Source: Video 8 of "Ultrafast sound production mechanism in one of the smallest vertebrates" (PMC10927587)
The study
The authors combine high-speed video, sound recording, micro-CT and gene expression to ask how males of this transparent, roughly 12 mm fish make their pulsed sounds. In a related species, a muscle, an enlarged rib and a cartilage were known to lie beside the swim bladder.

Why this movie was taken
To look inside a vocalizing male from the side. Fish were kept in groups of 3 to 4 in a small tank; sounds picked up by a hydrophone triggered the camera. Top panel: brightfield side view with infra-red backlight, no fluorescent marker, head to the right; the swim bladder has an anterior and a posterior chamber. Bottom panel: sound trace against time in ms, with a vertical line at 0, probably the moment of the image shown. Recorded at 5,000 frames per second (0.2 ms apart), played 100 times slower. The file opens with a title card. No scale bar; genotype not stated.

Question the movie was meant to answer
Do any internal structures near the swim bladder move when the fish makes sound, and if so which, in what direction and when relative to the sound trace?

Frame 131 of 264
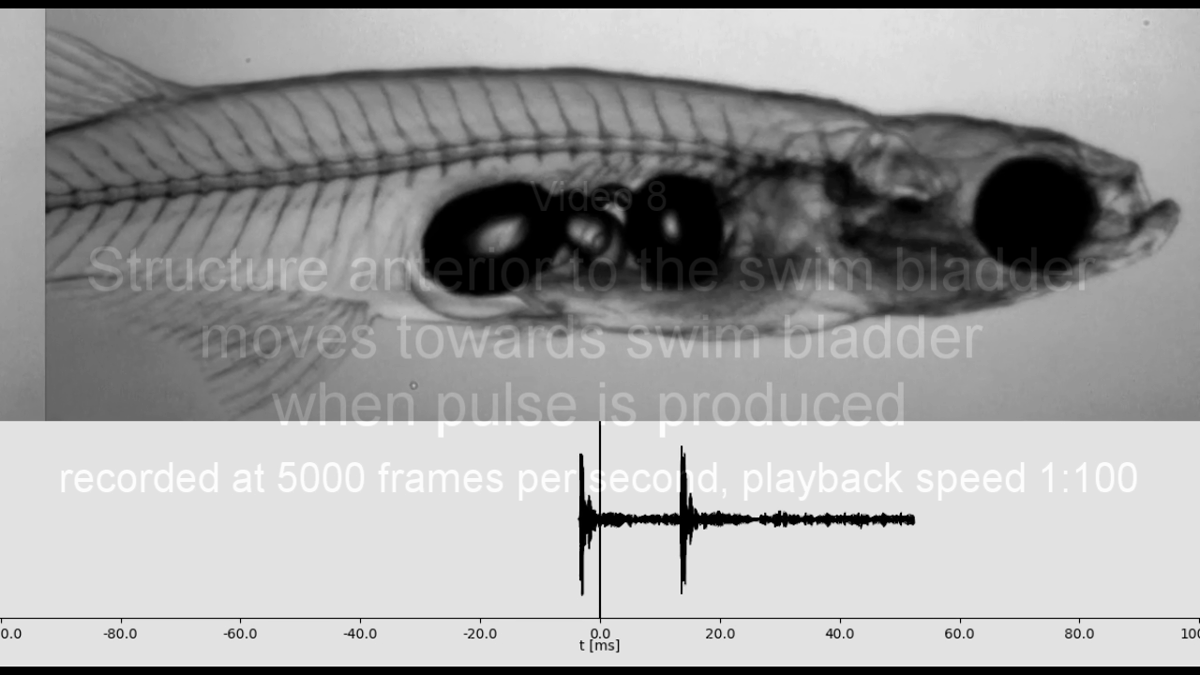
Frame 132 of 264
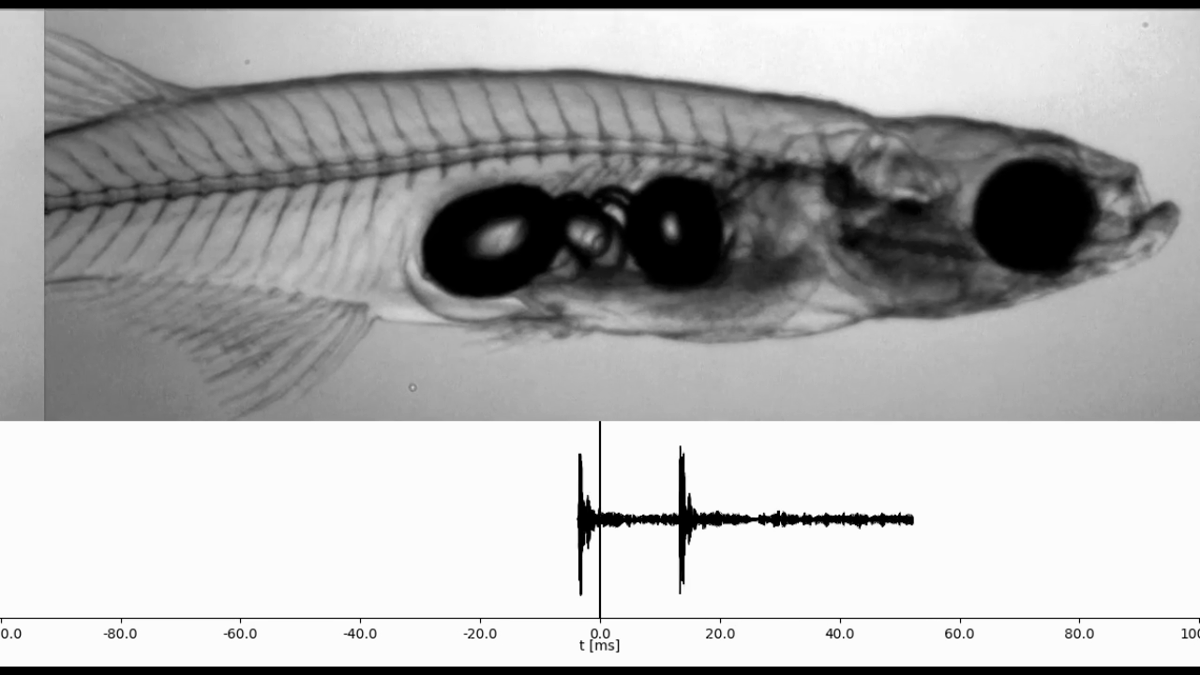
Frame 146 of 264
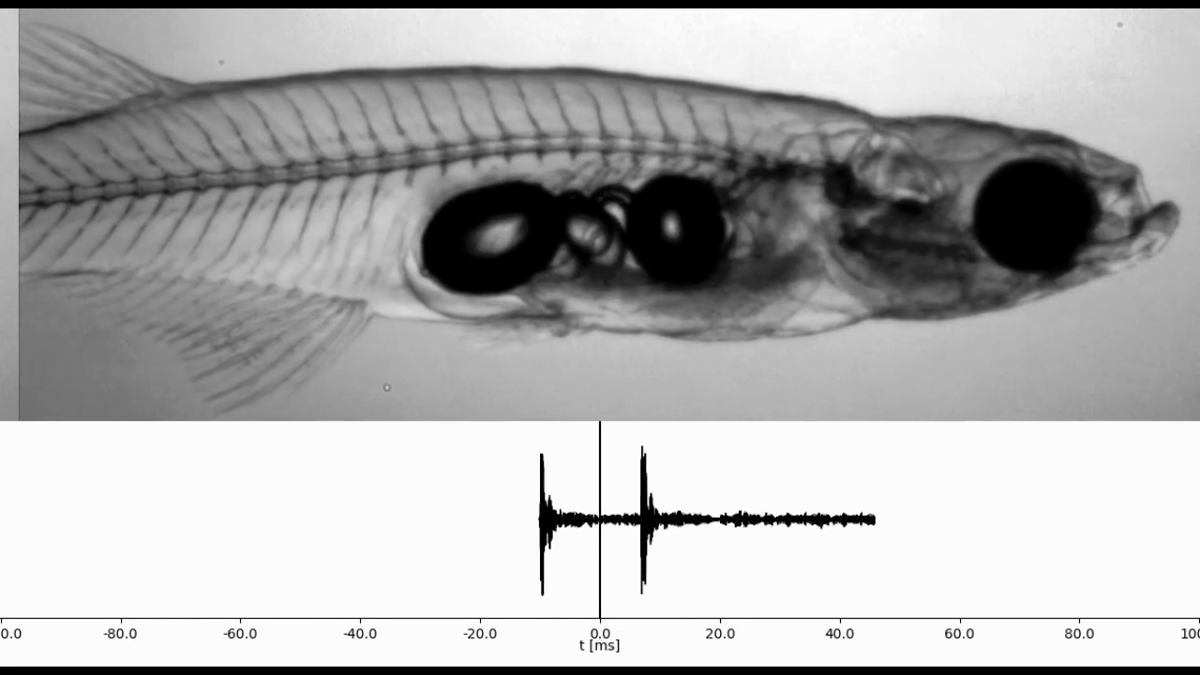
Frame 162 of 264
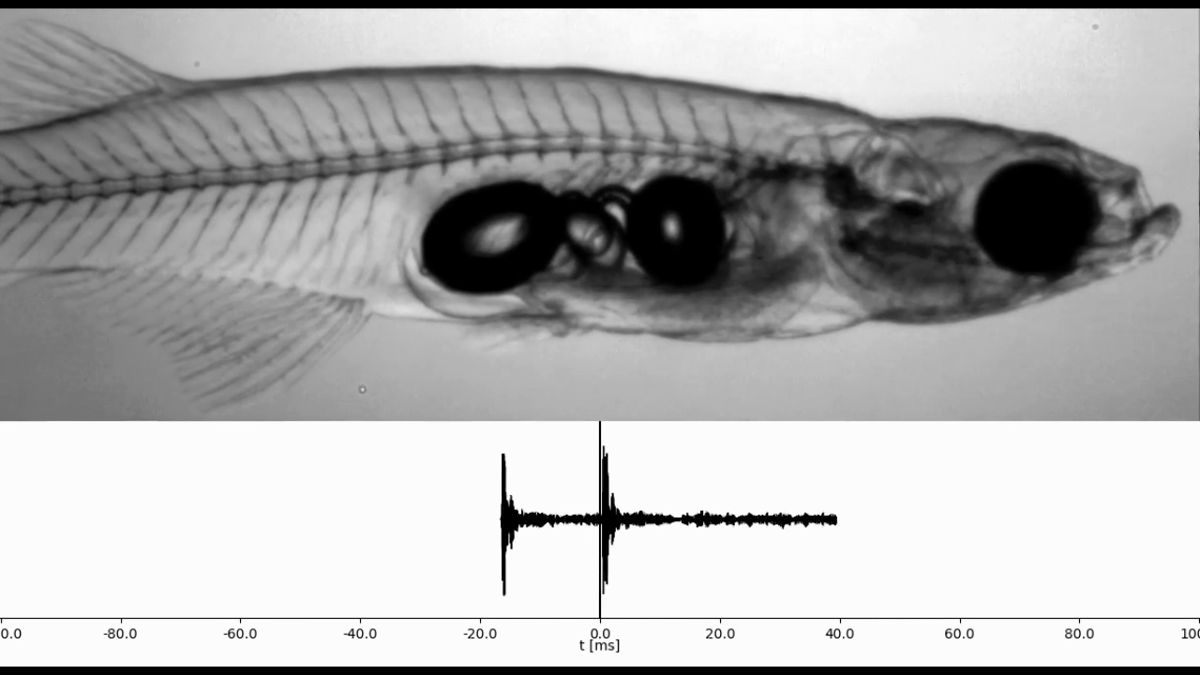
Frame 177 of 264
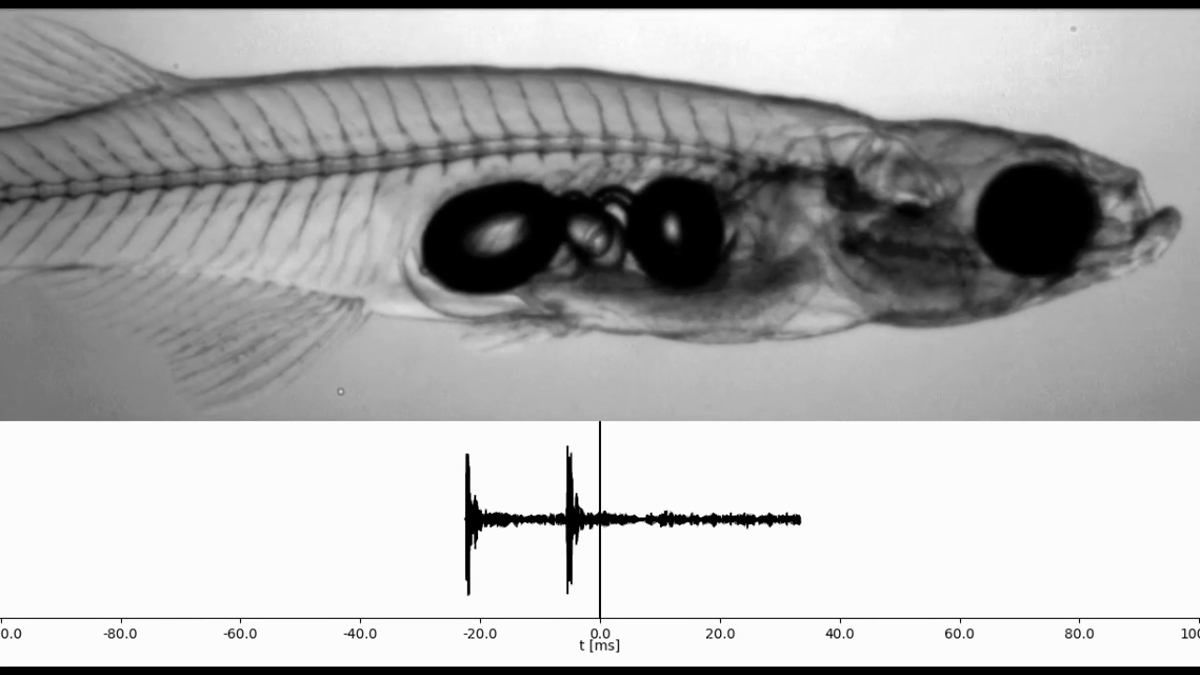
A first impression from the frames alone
The push long outlasts the sound and its release is silent. Seen: after each pulse the displaced state persists for about 4-5.5 ms from onset, while loud sound is over within about 2.5 ms. It then reverses between two consecutive file frames (133-134 and 177-178) with no burst in the trace. Inference: the bladder radiates only at the strike, which must be far more abrupt than the release. Stored elastic energy let go suddenly, followed by a slower muscle-limited return, would give that asymmetry. A click mechanism that is loud in one direction only is not explained by the background.

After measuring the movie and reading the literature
Swim bladder stays dented after the click
In this movie's two clicks a small structure at the front of a male Danionella's swim bladder stays pressed in for about 4-6 milliseconds, longer than the loud part of the sound, and then springs back without a clear second sound, whereas the source paper already reports this hold and a slower return with a faint after-sound.

A male Danionella makes each click by throwing a small cartilage against the front of its gas-filled swim bladder. The first reader noticed that the dent lasts longer than the loud sound and that its release seemed silent. The first point holds for both clicks in this movie. The second cannot be shown here and does not agree with the source paper.

After removing body drift, the front margin of the anterior chamber switches between two states. In the second click it is displaced from frame 165 to 177 and back by 178. In the first it returns around frames 133-134, spread over two or three frames (visible). Each file frame spans 0.417 ms because about half the camera frames are missing. The holds last about 5.0-5.8 ms and about 4.1-4.5 ms. This sampling cannot show whether the strike is faster than the return.

The loud sound has fallen by 2-3 ms. Is the return then silent? The trace has a small swelling about when the second dent is released, but equal swellings occur when nothing visible moves. After the first click the trace stays slightly raised past the release. Neither release can be called silent or audible.

In Movie S7, six of six clicks are followed about 5-5.5 ms later by a weaker burst. I could not resolve the matching movement, so that link rests on the paper. The hold repeats in Movies S5 (14 holds, about 6.3-6.7 ms) and S6 (8 holds, 4.2 ms). In S6 it outlasts the loud part only narrowly, and a faint tail continues beyond release.

The paper states that oscillations decay while the bladder is still compressed, that compression takes under 0.125 ms and relaxation 0.4-0.6 ms, and that this explains the quieter after-pulse. Fig. 2B and C plot it, and Fig. 2G plots this movie. Fig. 2G itself shows no obvious burst at the return. The paper's model is elastic release by the rib, then muscle relaxation. Neither step has been tested with force or electrical recordings.

The nearest other paper I opened describes pearl perch, where tendon rebound makes the louder part of the sound, but there the bladder is stretched rather than struck. What remains is small: hold times differ among recordings, with unknown cause, and the scale bar in Fig. 2G appears inconsistent with the movie.

Verdict: a real hold and a reasonable asymmetry idea, both already in the source paper. 'Silent' should read 'not separable from noise in this trace'.

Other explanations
1. Truly silent return, a one-way click. For: no distinct burst in S8 or Fig. 2G. Against: Fig. 1E and Fig. 2B/C after-pulses, and 6 of 6 pulses in S7. About 5%.
2. After-pulse is a tank echo or other sound, not the release. For: the paper assigns post-pulse oscillations to echoes, and I did not see release and burst together in S7. Against: the paper reports their coincidence. About 6%.
3. Sampling or registration artefact. For: the file skips frames and has crop jumps at 150-151, 173-174, 198-199, 228-229 and 254-255. Against: none falls on a release, and the change is local. About 1% for the hold; the abruptness is limited by 0.417 ms sampling.

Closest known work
PMC10927587 (source, opened): same hold, asymmetry and elastic-release model; differs in reporting a quiet, not silent, return. Nearest other paper opened: PMC3251524 (pearl perch, keyword passages): weak part from muscle stretch, louder part from tendon rebound; differs because the bladder is stretched and recoil is the loud phase. Carapid hook-and-release and catfish elastic spring are known to me here only through the source Discussion. PMC7596079, PMC6428821, PMC12950183, PMC9275728 seen as search hits only. Left as new: at most an unanalysed spread of hold times.

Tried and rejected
Whole-patch tracking showed body drift and crop jumps, not the strike. First trace segmentation used wrong rows and first registration failed; both redone. S2 and S7 frame differences did not separate strike from return, and the S2 crop was largely off the bladder. Stacked mean sound in S5 and S6 was contaminated by bright kymograph bands and missed pulses (S5 interval 10.3 +/- 5.2 ms), so no after-pulse is claimed there. Comparing strike and return speed in S8 was rejected as below the sampling limit.

